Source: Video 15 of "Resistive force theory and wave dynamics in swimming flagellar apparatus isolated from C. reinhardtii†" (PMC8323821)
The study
The authors isolate the flagellar apparatus (two flagella joined at their basal ends, without the cell body) from a wall-less Chlamydomonas reinhardtii strain (SAG 83.81), reactivate it with ATP, and study flagellar waves, coupling and swimming.

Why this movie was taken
It is a further example of an apparatus swimming near the substrate, used for phase analysis. Phase contrast at 1000 frames per second, intensity-inverted with the mean subtracted; no fluorescent marker. The basal body appears as a bright sphere. Two panels show the same apparatus; green lines are apparently the tracked flagellar contours, and the left panel adds red and blue traces, apparently the paths of the two distal tips. Printed clock 0 to 998 ms; axes in pixels, no scale bar; flagella are about 10 µm long.

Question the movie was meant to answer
How does each flagellum beat, how do the two beats relate in time, and how does the apparatus move?

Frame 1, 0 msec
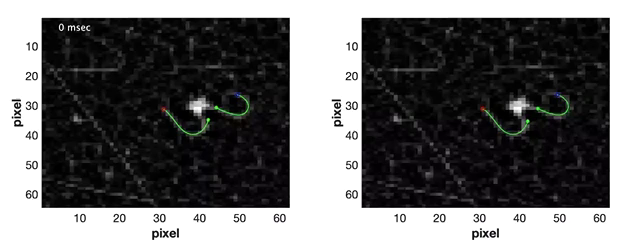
This is the motile machinery of *Chlamydomonas* without its cell: two flagella still joined at their basal bodies, which form the compact sphere between them. From other work, each axoneme has nine doublet microtubules around a central pair. Dyneins use ATP to slide neighbouring doublets, and the basal anchorage and inter-doublet links turn sliding into bends that normally travel from base to tip. In intact cells the two flagella usually beat in a synchronous breaststroke, with distal striated fibres linking the basal bodies. With the cell body gone and ATP supplied from outside, the experiment can ask what rhythm each axoneme generates, how basal and hydrodynamic coupling relate the two, and how the beats move so small a load.

At this instant the flagella hold different shapes. One makes a broad bend in its proximal half, curving beneath the basal bodies, then straightens toward its tip on the far side. The other leaves the base fairly straight and curls tightly in its distal half, so its tip points back. They are therefore not mirror images, perhaps because they are at different phases or have different waveforms or orientations. A single frame cannot separate these, nor show beating or swimming. Both tracings start slightly away from the sphere, so the most basal curvature is uncertain.

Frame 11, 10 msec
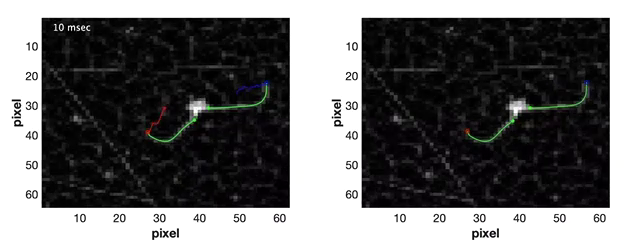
Both axonemes are actively bending, and each carries its bend from base toward tip, as dynein-driven sliding switching on progressively along the doublets would produce. In the flagellum that curved beneath the basal bodies, the proximal part swings outward and straightens while the bend moves into the distal half. Its tip hardly moves for the first 4 ms, then sweeps away. In the other flagellum, the distal curl opens as its bend nears the tip, leaving a long, straight proximal shaft.

Traced from base to tip, the two bends curve in opposite senses, roughly mirrored about the base, and the second is already further along. The starting asymmetry therefore probably reflects, at least partly, a phase offset. This is less than a clear full cycle, so frequency and locking remain open. The basal bodies barely shift. The second flagellum's longer tracing is not growth; it probably reflects recovered basal contour and perhaps less out-of-plane tilt.

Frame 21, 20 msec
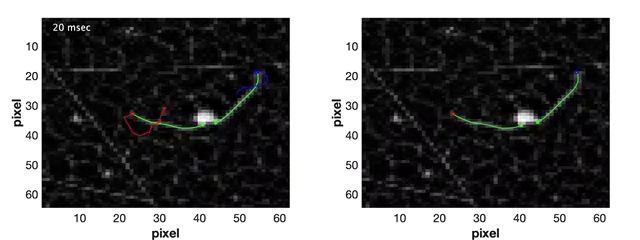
Both flagella now perform a breaststroke-like sweep, and the apparatus recoils against it. Their shafts swing in opposite rotational senses toward the same side of the basal bodies, opening from a bent "V" to a nearly straight line at about 16 ms and then past it. Meanwhile the basal bodies move the other way by roughly a fifth of a flagellar length. In resistive force theory, a slender filament meets more drag broadside than lengthwise, so extended shafts sweeping sideways should push the apparatus this way. This is probably the power stroke, though net swimming needs a full cycle.

In the flagellum that began beneath the basal bodies, the old bend runs off the tip, whose path turns back inward. By 20 ms a bend of the same sense appears near its base, probably starting the next beat. The partner's shaft stays straight and keeps a short distal hook, with no clear new basal bend. Its earlier lead has thus shrunk or reversed, so the offset is not fixed; locking remains unresolved.

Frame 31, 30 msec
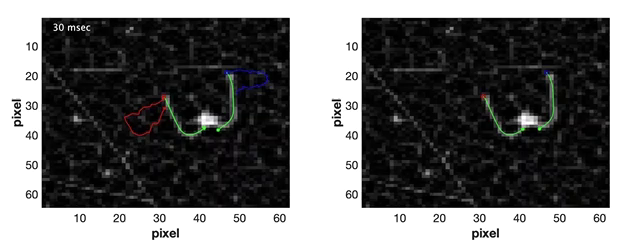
Both flagella finish the power stroke and turn into recovery. Their distal halves swing inward until the shafts lie roughly parallel on the trailing side of the basal bodies, in a "U". Meanwhile each axoneme builds a new bend near its base, probably by dynein activity switching between opposite sides of the axoneme. The flagellum that began beneath the basal bodies tightens its bend first; its partner follows a few milliseconds later. The bends are now nearly mirror images, so the two beat close to in phase, with the former leader slightly behind.

The first flagellum's tip has nearly closed a loop, but its bend still lies nearer the base and its distal arm is straighter than at the start. Its beat is therefore not yet complete and must last longer than 30 ms (below about 33 Hz). The partner's tip path also nearly closes, but its bend is still more proximal than at the start, so it has further to go and its cycle is probably longer.

The basal bodies advance only slightly, mostly before 24 ms, then stall, as expected when the distal shafts stop sweeping broadside.

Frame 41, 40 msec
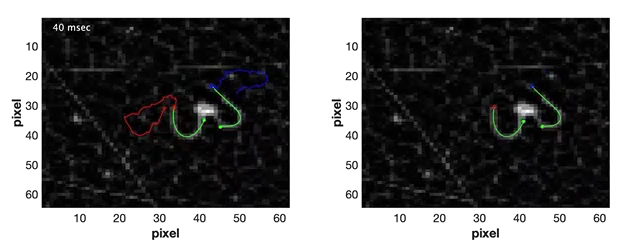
Both flagella are now in recovery, and the apparatus slips backward. In each axoneme the bend moves tipward, shortening the distal arm and lengthening the segment between base and bend. Meanwhile the basal bodies retreat by about a sixth of a flagellar length, toward the side their tips occupy. With almost no inertia, the body should move as drag on the bending flagella dictates, and so small a load resists little. Much of the power-stroke advance is thus given back.

The flagellum that began beneath the basal bodies now forms a deep mid-length "U". Its partner's bend sharpens nearer the base, and its distal arm swings inward, mainly at 32–36 ms, so it still lags. Its untraced stub exaggerates this lag somewhat.

The first flagellum regains its starting curvature at about 38 ms, so its first beat runs near 26 Hz. The partner, not yet back to its distal curl, needs over 40 ms. Unequal intrinsic rates or a passing phase shift could explain this.

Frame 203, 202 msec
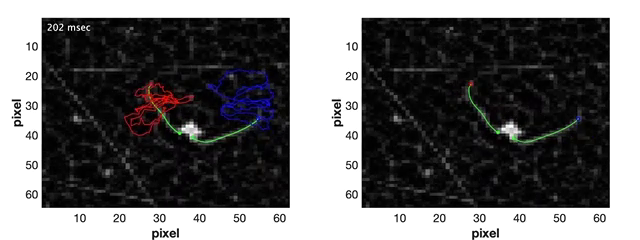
The apparatus is still beating steadily and makes net headway, but its two axonemes run at different rates. From 40 to 202 ms the first flagellum repeats about every 36–37 ms (near 27 Hz) and its partner about every 43–44 ms (near 23 Hz). In the latest beat the first regains its 162 ms shape after about 36 ms, the partner after about 44 ms. The unequal rates suggested at 40 ms are therefore supported.

The phase order changes as a result. The first flagellum pulls ahead until the two are about half a beat apart near 110–130 ms. By about 180 ms it has gained so much that the partner now bends first, by roughly 10 ms, shrinking to about a fifth of a beat at 202 ms. The partner has not sped up; the first is catching it again. Basal and hydrodynamic coupling is probably too weak to hold the two together. At the half-beat offset the basal bodies rock sideways more than fore and aft, as expected when one flagellum sweeps while the other recovers.

Between about 168 and 188 ms the basal bodies slip back and toward the first flagellum, then advance faster and farther as the shafts sweep broadside, gaining roughly a tenth of a flagellar length in this beat. Since the early beats the apparatus has also turned about 45° toward the first flagellum's side. Unequal thrust could explain this, but substrate drag could contribute.

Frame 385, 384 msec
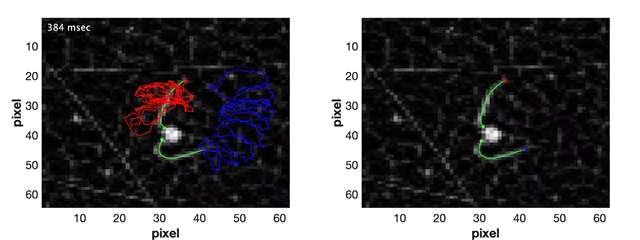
The first axoneme keeps outpacing its partner while the apparatus swims along a curve. Between 202 and 384 ms it repeats about every 36 ms and the partner about every 43 ms. It draws level near 265 ms, leads by about 8 ms at 307 ms, and is nearly half a beat away by about 340 ms. In the latest beat the partner therefore appears to lead again, by 12–15 ms, or about a third of a beat. The similar order at 202 ms is no sign of locking: the first has gained most of a beat in between.

Staggered strokes should leave sideways forces uncancelled: the basal bodies swing toward the first flagellum, then back, by about a fifth of a flagellar length, while creeping forward. When the two were in step near 260 ms, they rocked mainly fore and aft instead.

Since 202 ms the apparatus has turned about 50° farther toward the first flagellum's side, roughly 10° per beat, yet the basal bodies have moved only about a quarter of a flagellar length. Turning continues at much the same rate whether the beats are in step or staggered, so the phase offset probably does not set it. In the latest power stroke the partner's shaft nearly straightens while the first flagellum keeps a distal hook, but across these beats the partner's hook is at least as large. The hook therefore does not explain the turn; another difference in thrust or substrate drag remains possible.

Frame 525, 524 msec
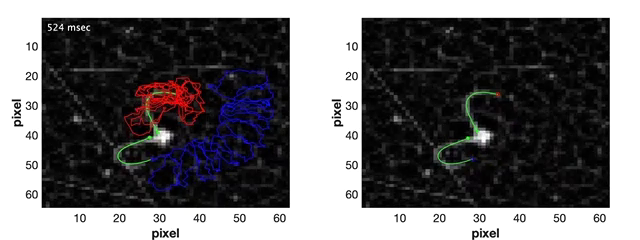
The two flagella now beat almost together, because the faster one has caught up again. The partner's lead shrinks from about 14 ms near 392 ms to 9 ms, then 4 ms, and is gone by about 510–520 ms. In the latest beat they straighten side to side at about 494 ms, then sweep back as near mirror images, with the first flagellum perhaps 1–4 ms ahead. By 524 ms it has regained its 484 ms shape and gone slightly further, after about 38 ms. The partner's bend is still more proximal than it was then, and its beats last about 43 ms.

The gap closes somewhat more slowly than between 202 and 384 ms. Weak coupling might resist the drift, or beat-to-beat noise could account for the difference; either way the drift does not stop as the phases meet.

Near-synchronous strokes drive the basal bodies mainly fore and aft, a little over a quarter of a flagellar length forward by 504 ms, then mostly back during recovery. The smaller sideways swing supports staggered thrust as its earlier cause. The apparatus has turned about 35° more toward the first flagellum's side, so phase offset alone probably does not explain its curved path.

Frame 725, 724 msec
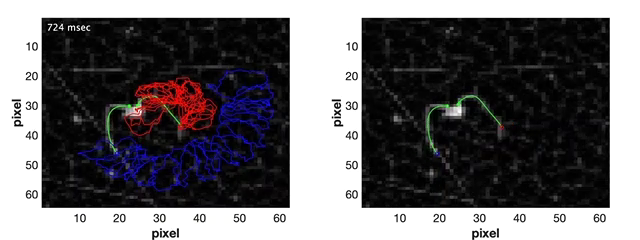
The first axoneme has lapped its partner once more, so the partner again appears slightly ahead. After meeting near 510–520 ms, the first flagellum leads by about 10 ms at 560 ms, is nearly half a beat away around 610–630 ms, and by 650 ms trails the partner's next bend by about 12 ms. Since 524 ms it has gained almost a whole beat, repeating about every 36–37 ms against 43–44 ms.

From 684 ms the partner's recovery bend lies farther from the base and reaches the distal part by 700 ms, when the first flagellum's bend is only near mid-length. This lead shrinks from about 8 ms to almost nothing as both sweep back, and by 720–724 ms both have new basal bends. The first flagellum has passed through a full beat by then, whereas the partner, in one of its slower beats, has not.

The basal bodies retreat until about 704 ms, then advance farther, netting roughly a tenth of a flagellar length. Since 524 ms the apparatus has turned nearly 50° more toward the first flagellum's side. Turning thus persists with either flagellum leading, suggesting a lasting mechanical asymmetry. At 714 ms the first flagellum nearly straightens while the partner keeps a short hook, the reverse of 384 ms, so the hook is again no explanation; substrate drag remains possible.

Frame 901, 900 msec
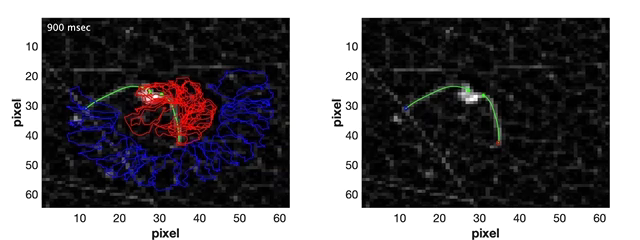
The two axonemes still beat out of step, at clearly different rates. Between 724 and 900 ms the first flagellum repeats about every 36 ms and the partner about every 44 ms. In step near 738 ms, the first leads by about 6 ms at 783 ms and 15 ms at 826 ms, so in the latest beat it trails the partner's next bend instead. The partner regains its 860 ms shape at about 904 ms, the first already at about 896 ms.

The partner leads by 10–12 ms in recovery, with its deep "U" at 870 ms and the first flagellum's at about 880 ms. That lead shrinks to about 6 ms as both bend near the base around 900 ms. The same sequence of meeting, separating and lapping has now repeated in each stretch of the movie. A faster first flagellum is thus sufficient to explain the changing phase order, and coupling is probably too weak to hold the rates together.

The basal bodies retreat, and swing toward the first flagellum, until about 880 ms, then advance farther, gaining about a seventh of a flagellar length. The apparatus has turned another 50° or so toward the first flagellum's side since 724 ms, consistent with a lasting asymmetry.

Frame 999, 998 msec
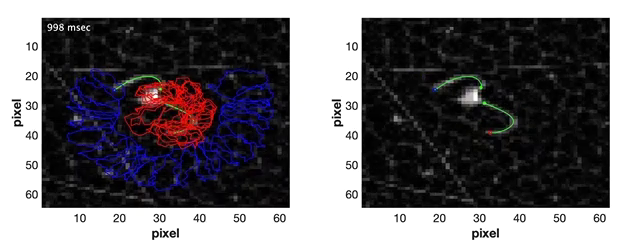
The first flagellum has caught and passed its partner again. The partner's 6 ms lead near 910 ms is gone by about 951–960 ms, when both carry a recovery bend through mid-length together, and by 998 ms the first is about 15 ms ahead. It now carries its next bend beyond mid-length while the partner's is still forming at the base. Over these beats the first repeats about every 36–37 ms (27 Hz) and the partner about every 46–48 ms (21–22 Hz).

Around 984–992 ms the partner stays extended, almost straight, while the first carries its recovery bend outward. Its new basal bend comes perhaps a few milliseconds later than its usual 43–44 ms rhythm predicts. Its longest earlier beats were about as slow, so this is probably ordinary beat-to-beat variation, though substrate drag might have held it.

While both shafts sweep nearly in step, from about 964 to 984 ms, the basal bodies advance by roughly a quarter of a flagellar length. They then slip back and sideways toward the partner as the first recovers alone. The basal bodies end close to where they were at 900 ms, but that was the forward extreme of a beat and this is a retreat; averaged over beats, they crept forward by about a tenth of a flagellar length. Turning continues toward the first flagellum's side.

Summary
Two axonemes joined at their basal bodies beat on ATP alone, without a cell. Each repeatedly forms a bend near its base and passes it tipward, presumably through dynein-driven sliding. Both extend and sweep back in a breaststroke-like power stroke, then recover in a "U". In 0–20 ms the basal bodies moved forward about a fifth of a flagellar length, but by 40 ms recovery had returned much of that. Over the whole movie they gained on average only about 0.06 of a flagellar length per beat.

The first flagellum beats faster throughout, at about 27.3 Hz (36.6 ms) against 23.0 Hz (43.5 ms). It therefore keeps overtaking its partner: the two meet near 45, 265, 515, 738 and 955 ms, drift half a beat apart in between, and then seem to swap leaders. In step, the basal bodies rock fore and aft by over a quarter of a flagellar length; half a beat apart, they rock about half as far fore and aft and twice as far sideways. Meanwhile the apparatus turned steadily toward the first flagellum's side, about 250° in all or 10° per beat, its basal bodies following a path narrower than a flagellum is long.

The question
Largely answered. The movie clearly shows base-to-tip waves in both flagella. The beats are not phase-locked: the first flagellum gains one beat about every 235 ms, slipping continuously with only small variations in rate. Whether those variations reflect weak coupling or noise is unresolved. The apparatus swims in a tight curve with recoil every beat. Because turning continues at a similar rate at every phase offset, the offset does not set it; its actual cause remains open.

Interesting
1. The faster flagellum lies inside the curve: its tip loops overlap centrally while its partner's ring them. In one of the study's simulated movies, with flagella beating at about 50 and 56 Hz, the faster one instead rides outside. Frequency alone therefore probably does not set the turn. The two have similar average total bend, but the partner's tip reaches about a tenth farther sideways, so waveform may matter; substrate drag is also possible. Force calculations using each flagellum's measured contours, and recordings farther from the substrate, would test this.

2. The rate difference could reflect *cis/trans* identity. In reactivated cell models the *trans* flagellum beats about 30–40% faster than the *cis* [PMC3973360]; here the difference is nearly 20%. This is speculative, because the lost cell body leaves them unidentifiable. Vary calcium, or compare *ptx1* mutants, whose reactivated flagella have similar frequencies [PMC11098555].

3. Steady slipping at only about 4 Hz mismatch is surprising. In intact cells, total basal coupling has been estimated at 40 Hz or more [PMC11098555], which should easily lock such flagella. The connecting fibres may have been weakened by isolation or altered by calcium or ATP conditions, but this movie does not show them. Image the centrin-containing fibres in apparatuses that lock and that slip, across calcium and ATP levels. *vfl3* lacks striated fibres but also varies from none to six flagella per cell [PMC7267773], so it is an imperfect comparison.

